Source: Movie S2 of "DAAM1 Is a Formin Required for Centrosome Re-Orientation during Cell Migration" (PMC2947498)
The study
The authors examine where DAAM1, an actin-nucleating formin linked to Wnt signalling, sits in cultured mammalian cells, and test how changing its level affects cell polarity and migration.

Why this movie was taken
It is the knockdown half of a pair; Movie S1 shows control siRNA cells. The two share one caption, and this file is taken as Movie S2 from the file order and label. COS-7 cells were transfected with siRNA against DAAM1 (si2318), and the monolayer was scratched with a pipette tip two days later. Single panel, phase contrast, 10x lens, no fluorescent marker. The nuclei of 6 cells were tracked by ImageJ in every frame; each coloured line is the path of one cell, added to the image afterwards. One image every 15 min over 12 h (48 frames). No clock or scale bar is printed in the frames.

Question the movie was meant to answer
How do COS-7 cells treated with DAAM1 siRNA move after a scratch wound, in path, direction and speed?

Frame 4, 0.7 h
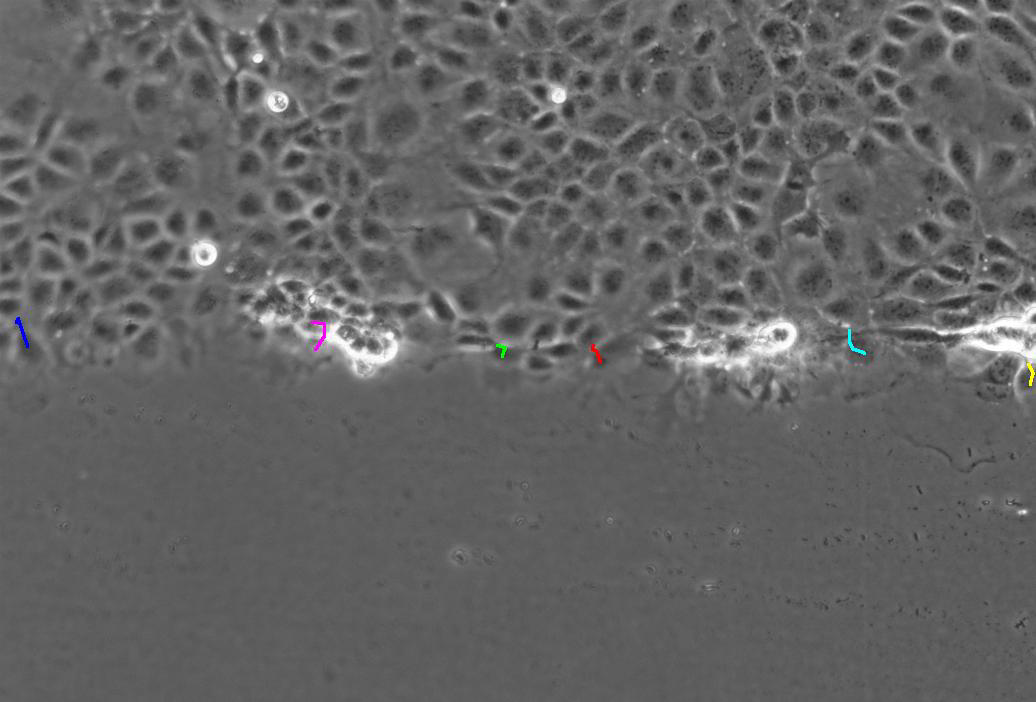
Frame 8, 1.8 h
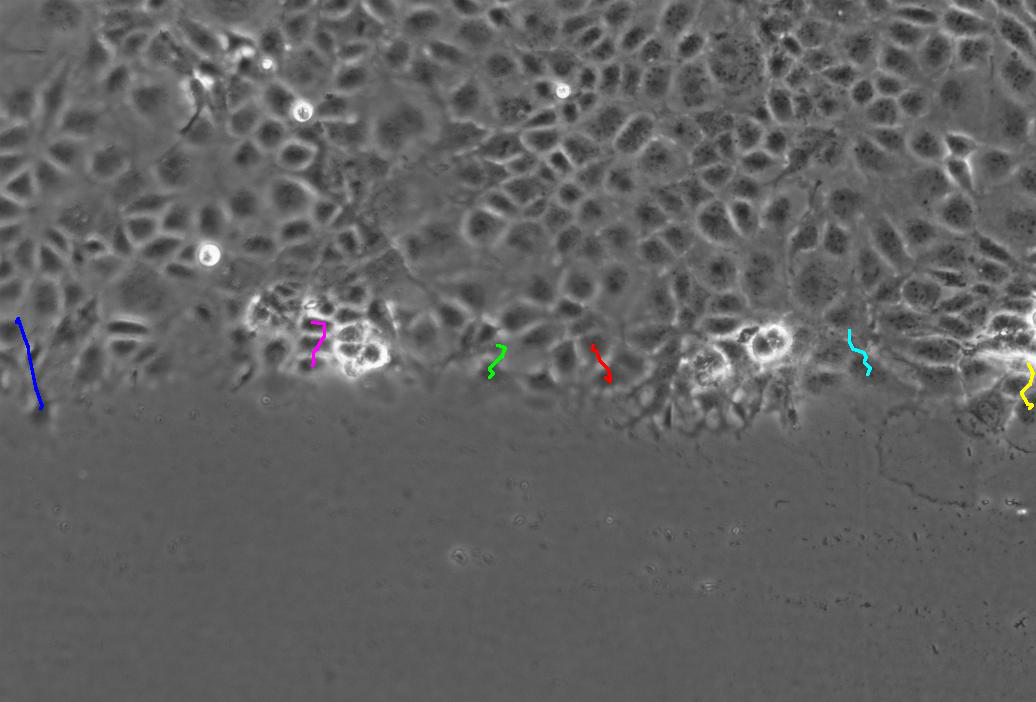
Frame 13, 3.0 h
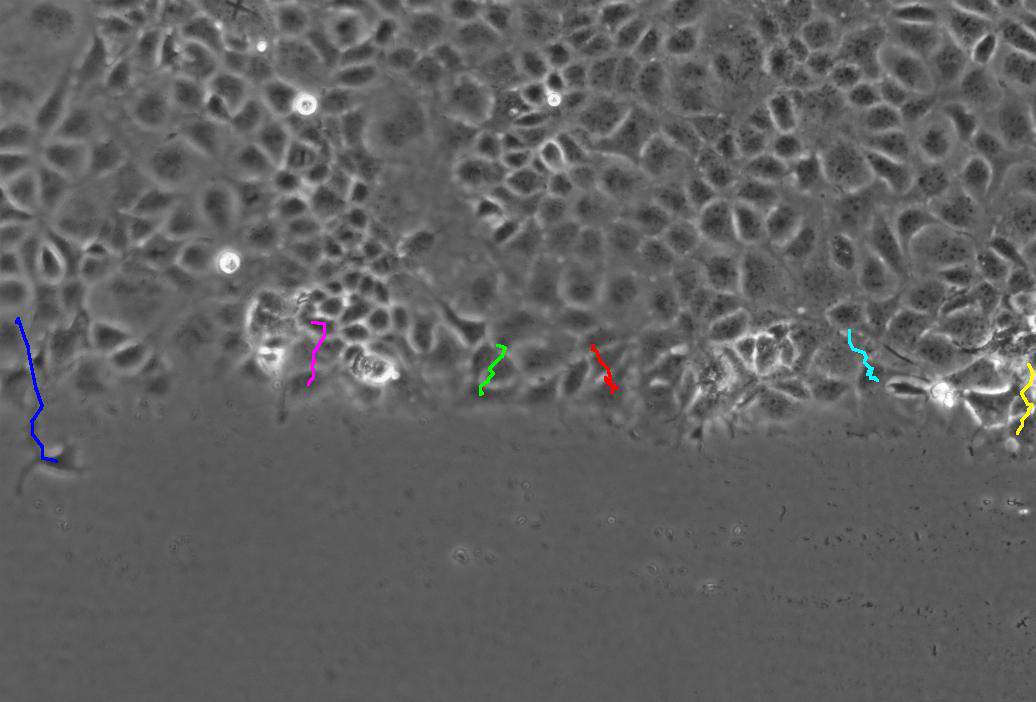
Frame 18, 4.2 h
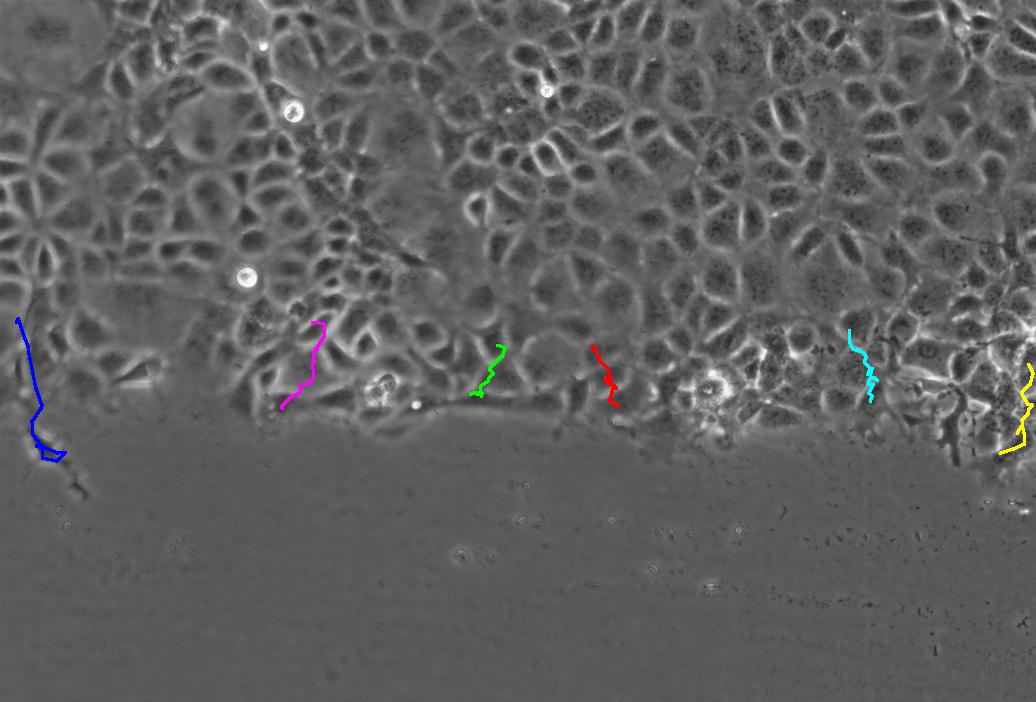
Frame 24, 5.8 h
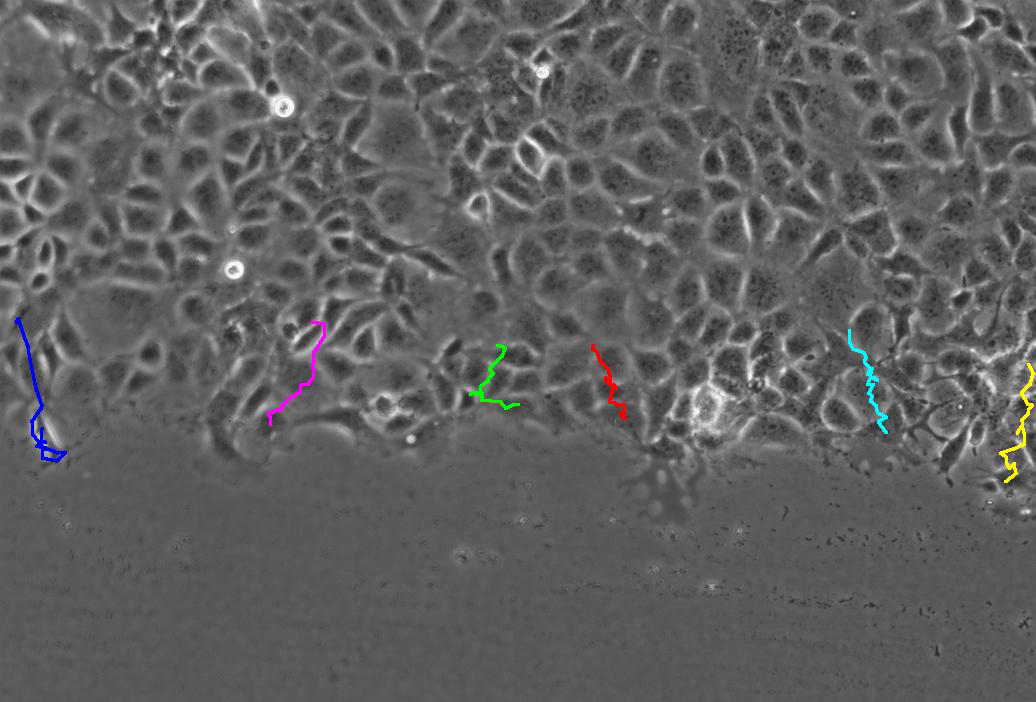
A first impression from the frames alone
Edge-wide switch from protruding to contracting at about 2.5-4 h. Several early fronts fail in one window. The far-right lamella collapses at 2.5 h, the splayed fringe right of centre shortens by about 3 h, the leftmost breakaway cell reverses at 3.2-4.2 h, and a taut border forms left of centre by 4.2 h (seen). The notes treat these as separate local events. Their timing suggests a shared change, such as rising RhoA-myosin activity along the edge or tension rebuilding as the folded sheet reattaches (inference).

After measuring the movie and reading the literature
Wound edge slows briefly, without edge-wide retraction
A few cells at the edge of one scratched cell layer pulled back at different times, but between 2 and 4.5 hours 14 of 16 stretches of the edge still moved forward, so the edge slowed briefly but did not switch from protruding to contracting.

The first reader saw several fronts fail between about 2 and 4.5 h in DAAM1-knockdown COS-7 cells and proposed a shared switch from protruding to contracting, perhaps driven by RhoA and myosin. No reporter, inhibitor or replicate field exists here, so the cause cannot be tested; the timing can.

The local events are real, but of four named, three are retractions or stalls. A large thin lamella at far right is whole at 2.25 h, folded at 2.5 h and gone by 3 h. A branched fringe shortens, but is longest at about 1.5 h, before the window. The leftmost cell stops at about 3-3.5 h, and its stretch of edge retracts longest at 5-6 h. The smooth border left of centre is visible by 3.25-3.5 h, yet it keeps moving into the wound.

I divided the front into 16 sectors. Through the window 14 of 16 gained ground; the two losers are neighbours at the collapsed lamella, one by only 1 px. The method registers that collapse as 69 px, although small changes in the out-of-focus left half would be missed. Retractions were not reliably clustered (p=0.18; other settings 0.04 to 0.85; 0.13 or 0.96 with lamella sectors merged), and distant sectors did not vary together.

One measurement does favour something shared: 13 of 16 sectors were slower at 2-3 h than both before and afterwards. But most were still advancing, so this is a pause in speed, and the control shows it in 7 or 9 of 16 sectors. With one field each, that difference cannot be assigned to knockdown.

The control also has single protrusions retracting while neighbours advance. Its retractions even appear more clustered (p<0.01 to 0.09), partly because the outline bites into thin lamellae. Any such clustering is therefore not special to the knockdown.

The best account is ordinary local protrusion and retraction on top of early unfolding that slows; the unfolding as cause of the slowing is inference. Local retraction preceded by RhoA activity is known (PMC8942371). COS-7 cells are reported to lack detectable myosin IIA, the isoform credited with lamella retraction (PMC2797395), so the proposed mechanism has no special support. The source paper reports branched protrusions and random movement and plots the tracks in Fig 4B without times. I found no edge-wide switch there or in the searches.

What remains is a weak lead, a brief slowing at 2-3 h, needing many fields.

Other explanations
Probabilities are for the main account of the grouping; with the best explanation at 80% they sum to 100%.
(1) Edge-wide rise in RhoA-myosin tension at 2.5-4 h, about 5%. For: the shared slowing (13 of 16 sectors), several failures within 2.5 h, one taut-looking border. Against: 14 of 16 sectors gain ground, the fringe starts before and the slowing is already present at 2-3 h, no correlation, no reporter. COS-7 are reported to lack detectable myosin IIA (PMC2797395), which weakens but does not exclude it.
(2) Knockdown-specific instability of large lamellae, about 8%. For: net-losing sectors 1-2 of 16 in knockdown, 0 of 16 in control; the paper reports multiple protrusions. Against: one lamella in one field; the control loses protrusions too.
(3) Focus, jitter or outline error creates the slowing, about 7%. For: left half out of focus, low-contrast edge, event counts vary with setting. Against: the dip is 13 of 16 in both settings, and the four named events are seen by eye.

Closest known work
Nearest: PMC8942371 (passages opened). Local protrusion-retraction cycles as normal probing, with high RhoA-GTP before retraction. Same kind of event; differs in imaging Rac1 and RhoA activity, not a DAAM1-knockdown scratch edge. Nothing is left as new for the local retractions.
PMC2947498 (passages opened): same movie; branched, random protrusions; no timing or synchrony.
PMC2797395 (passages opened): myosin IIA retracts and IIB extends lamellipodia; COS-7 lack detectable IIA. Same cell line; spreading cells, no wound.
PMC12527913 (passages opened): crawling at convex, purse string at concave edges in MDCK gaps; may bear on the local smooth border; other cell type and designed gaps.
PMC3167843 (not opened; abstract): sheet retraction on freeing an edge shows tension; immediate, not hours later.
PMC7380942 (not opened; abstract): Rac1/Rho oscillations drive protrusion and retraction at the front.

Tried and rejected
Knockdown outlines from checks caught debris or subtraction ghosts and were not used. Control outlines from a check made ghosts; a check was used, with its bites at frames 11 and 13 noted. Following the newest track tip jumped along old line; the lowest track point replaced it, and non-monotonic control blue and green values were not used. The control's p=0.003 for simultaneous retraction reflects frame 47, near the image bottom. The wide-closing knockdown outline adds some early events (frames 6-7) and distorts late speed. A narrower window chosen afterwards, frames 9-13 with the lamella merged, gave p=0.08 and 0.73 in knockdown, 0.03 and 0.27 in control. A check returned nothing and was rerun as a check.

